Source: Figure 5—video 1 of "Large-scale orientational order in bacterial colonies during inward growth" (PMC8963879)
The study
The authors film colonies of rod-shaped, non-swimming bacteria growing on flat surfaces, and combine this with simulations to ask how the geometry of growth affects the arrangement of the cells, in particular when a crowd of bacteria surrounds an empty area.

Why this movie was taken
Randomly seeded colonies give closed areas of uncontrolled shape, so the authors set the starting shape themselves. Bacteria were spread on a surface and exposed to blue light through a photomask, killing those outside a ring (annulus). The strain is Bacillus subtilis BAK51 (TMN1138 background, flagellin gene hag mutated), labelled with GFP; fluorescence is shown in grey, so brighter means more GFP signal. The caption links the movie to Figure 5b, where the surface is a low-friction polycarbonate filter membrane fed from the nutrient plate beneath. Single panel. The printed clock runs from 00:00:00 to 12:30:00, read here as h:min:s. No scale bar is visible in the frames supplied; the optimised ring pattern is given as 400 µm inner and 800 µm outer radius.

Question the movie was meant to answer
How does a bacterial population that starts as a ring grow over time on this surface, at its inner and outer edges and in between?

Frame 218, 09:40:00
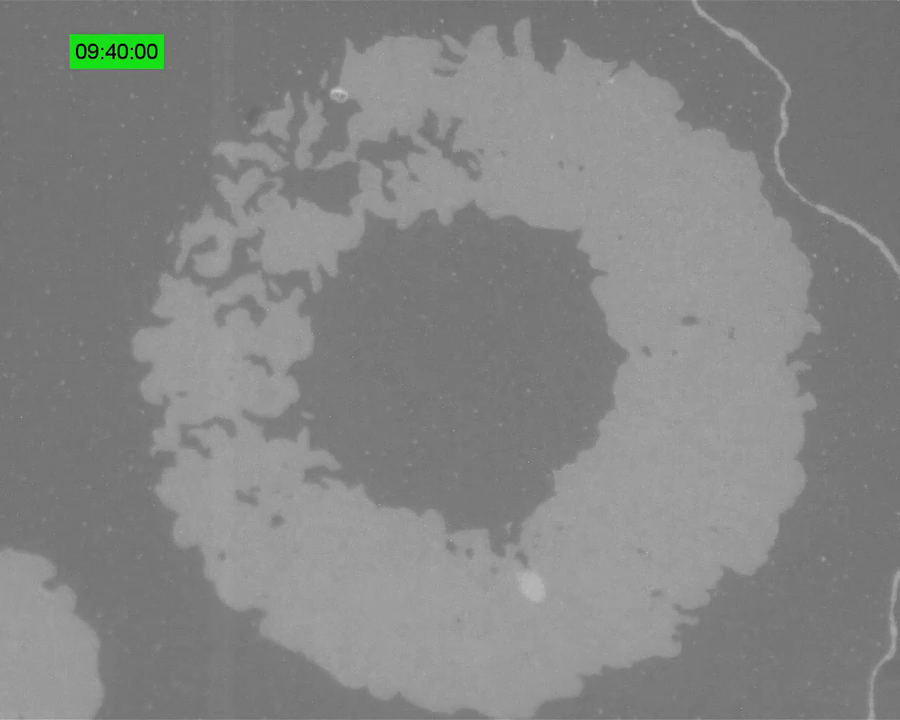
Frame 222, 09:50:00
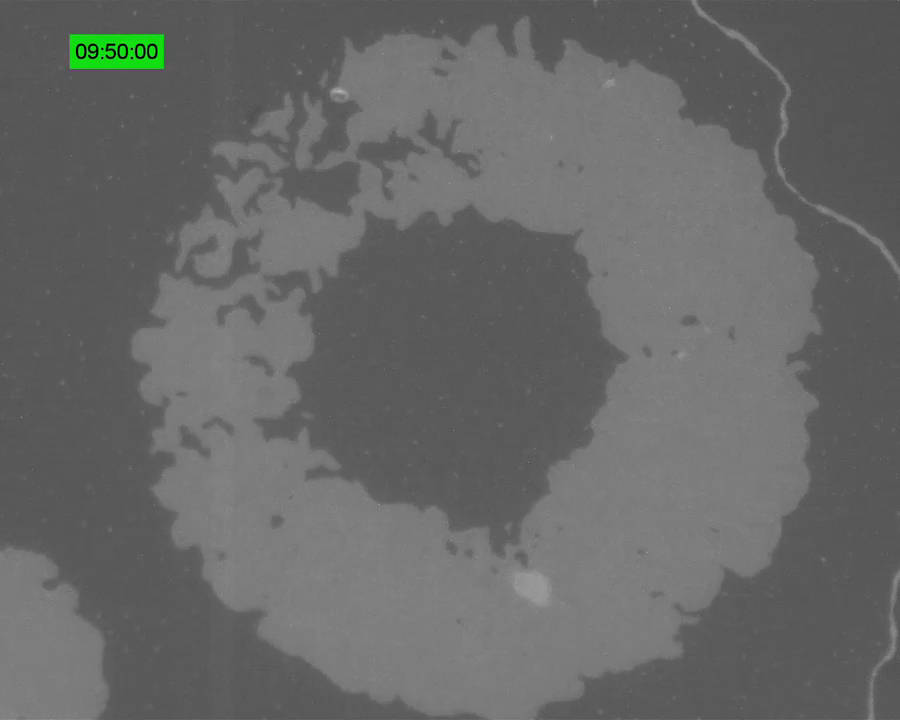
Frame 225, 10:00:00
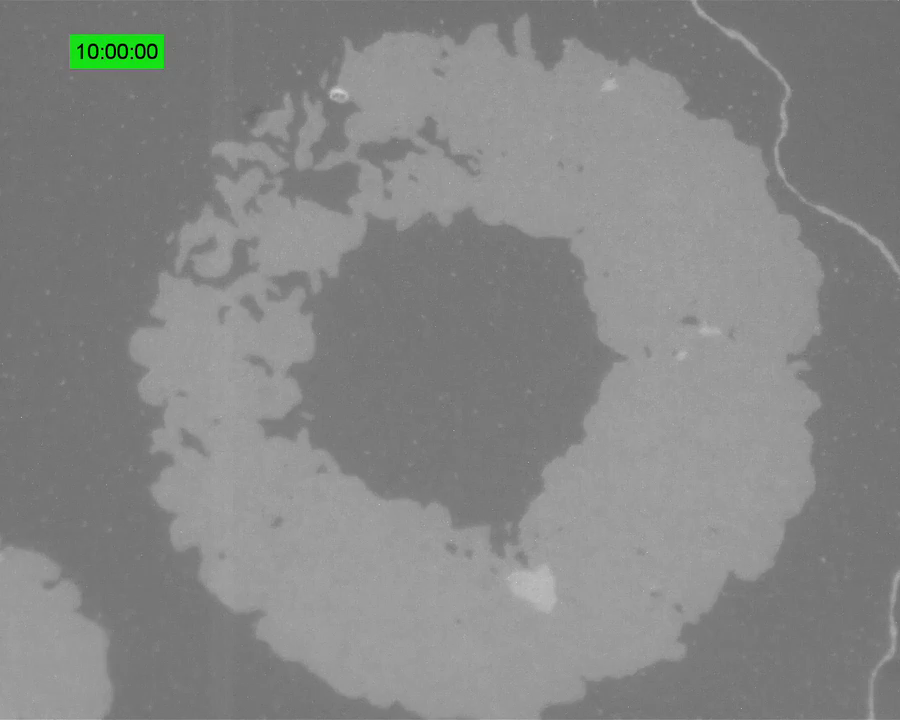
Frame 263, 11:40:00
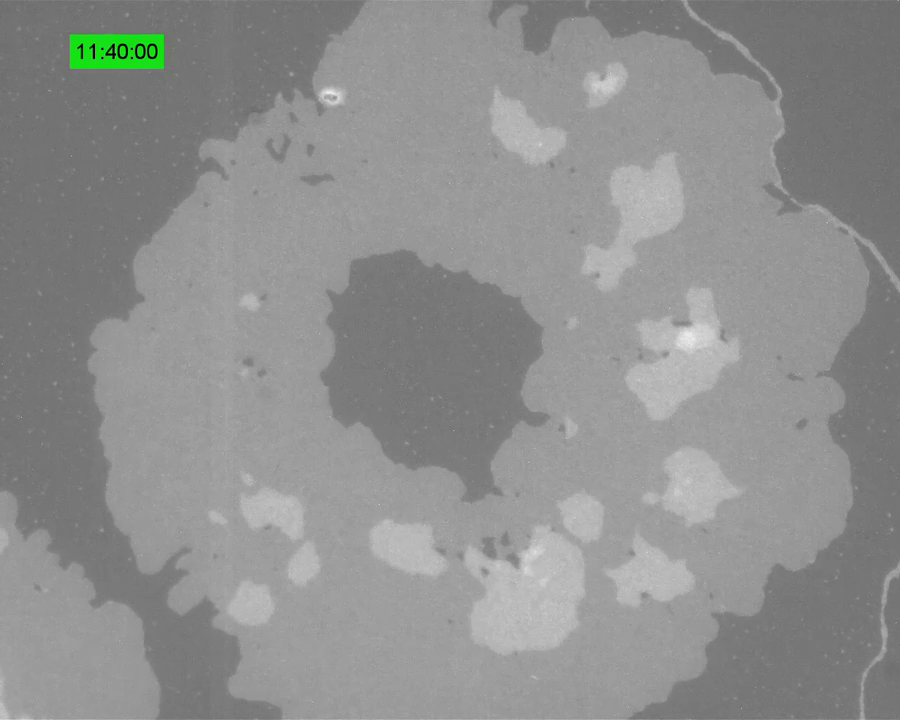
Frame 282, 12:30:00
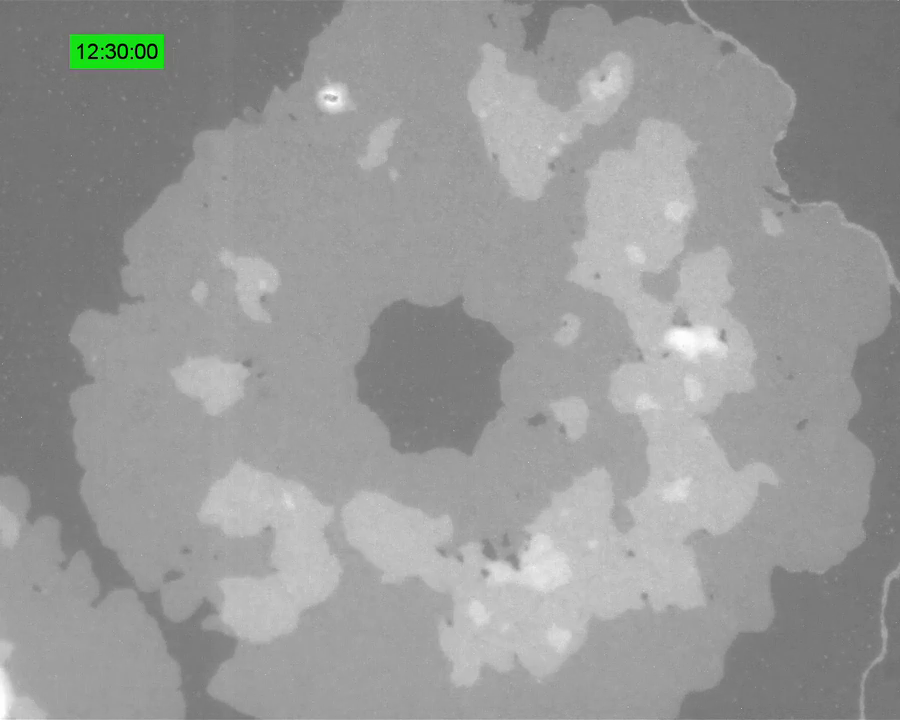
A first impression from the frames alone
A stalled point on the closing edge becomes a cusp, then a trapped pocket, with a stack just behind it. Seen: a small step on the right inner rim deepens into a cleft by about 10:40 while both flanks advance. A tiny pocket lies at its tip, a bright patch appears just behind it by 11:40 and grows, and by 12:30 the cleft is sealed into a pocket. The upper cleft earlier left a row of pockets. Inference: local pinning of the front may turn edge advance into cusps, pockets and stacks in sequence, giving one common origin for features otherwise described separately. Cells may converge from both flanks at the tip with mismatched orientation.

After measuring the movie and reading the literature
Trapped gaps often sit beside new bacterial layers
In one closing ring of bacteria, a notch that stalled was sealed into a small empty pocket with a second cell layer starting beside it, and 15 of 28 new layers in that ring started close to such a gap, more than position alone predicts, although 13 did not and most gaps never gained a layer.

The claim that stalled cusps turn into pockets and then stacks, as a common cause, is not established. It needs replicate rings, a matched count behind smooth and cusped rim, cell orientation at cusp tips and artificial pinning, none possible here. The one usable comparison goes against a special role for cusps: gaps left by inner-rim clefts are followed by a stack in 8 of 23 cases and gaps left by ordinary mergers in 8 of 24.

The single observation is real. At the lower right of the closing rim a notch stops at about 10:40. For twenty minutes its tip stays within a pixel while the rim 20 degrees away gains 24 pixels. The tip is then pinched off as a pocket, and a second tip just inside is sealed by about 12:20. A second cell layer is first detected at about 11:20, on the outer side of the first pocket, and grows from 10 to 859 pixels. So the layer follows the first pocket but precedes sealing of the second.

Across this one ring, 15 of 28 new layers start within 15 pixels of a gap already there. Median distance is 12.8 pixels against 32 at the same radius, and resampling whole sectors keeps the excess. Against a general rule, 13 of 28 layers have no near gap, 45 of 62 lasting gaps have no layer, the excess shrinks at the strictest gap threshold, two of eight sectors run the other way, and late events show less. In a close-up movie of the same surface the only new stack begins about 15 micrometres from the only large gap, one event with no chance level. In an agarose movie notches close with no obvious stack.

The cause is untested. I favour gaps as markers of seams or poor spots where a compressed sheet gives way first. Debris or killed cells caught in notches remains a live rival, since the paper's close-ups show bright objects there. A speck test found nothing unusual at the two pocket sites before the front came, but gap-side stack sites did tend to have brighter specks, in a test confounded by gap edges. Pockets hardly move, which does not separate pinning from passive remnants.

The paper reports second layers near the critical radius from stress and friction. I found no mention of gaps or clefts, though its figures show both. The nearest opened paper ties layers and holes to orientation defects in motile Myxococcus; front pinning with holes is also known. What is left as new is a modest association in one growing ring.

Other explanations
1. Debris or killed cells caught at notches and seams, which hold the front, prop up cells, or both (about 20%). For: the paper's close-ups show bright objects collected at rim notches (Figure 5c, supplements 4 and 8b), and several gap-side stack sites had a bright speck four exposures earlier (mean rank 0.24 for 15 gap-side events, 0.39 for 13 others). That test is weak because gap edges themselves raise local contrast. Against: no unusual speck lay at the two pocket sites before the front arrived (ranks 0.17-0.60 and 0.42-0.89). Not excluded.
2. Compression near the middle of the ring alone, gaps coincidental (about 15%). For: paper's simulations; 13 of 28 stacks lack a near gap. Against: same-radius and local controls.
3. A static poor or sticky patch of membrane that pins the front and raises friction (about 12%; overlaps the main reading). For: tip and pockets do not move. Against: nothing visible there beforehand, but a non-fluorescent patch would not show. SEM shows uneven pore density but not at this site.
4. Reader's strong form, the cusp as common origin (about 6%). Against: merger gaps do equally well; 13 of 28 stacks have no near gap.
5. Image artefact (about 2%). Against: intensity was rescaled per exposure and the patch grows over 8 distinct exposures.

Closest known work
Nearest opened: PMC11754464 (passages). In Myxococcus, +1/2 orientation defects promote new layers and -1/2 defects promote holes. Same: layers and holes tied to local cell arrangement. Differs: motile cells that do not grow in the assay; holes open inside the sheet rather than being left by unfinished closure.
PMC6513619 (opened, passages): E. coli fronts are locally pinned on rough agar; obstacle model gives colonies with small holes. Same: pinning and holes. Differs: expanding colony, population genetics, no second-layer link in the passages read.
PMC8963879 (source, opened): same movie, layers near the critical radius from stress, no gap link found.
PMC4690605, PMC4208374, PMC6180060 (search abstracts only): obstacles distorting a front; planar-to-bulk transition in E. coli; growing colony as an active nematic.
Left as new, if it repeats: in one growing non-motile monolayer, new layers start nearer to trapped gaps than radius predicts. The search was eight queries over titles and abstracts.

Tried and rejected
A check returned no output. Checks used the wrong sign for the stage shift and a noisier gap rule; a check gave weaker results (12 of 28 events within 20 px; same-radius mean rank 0.34, p = 0.017). A check replaces their statistics. Texture flow read near zero everywhere and its bare-membrane control gave a false late shift, so cell flow is unmeasured. The -12 degree ray gave outliers (frames 250 and 258), ignored. Gap origin labels rest on a 5 px window and a brightness threshold from frame 194 on, so early origins are uncertain. The speck test is confounded by contrast at gap edges. Pixel scale of about 2 um is inferred from the ring size.

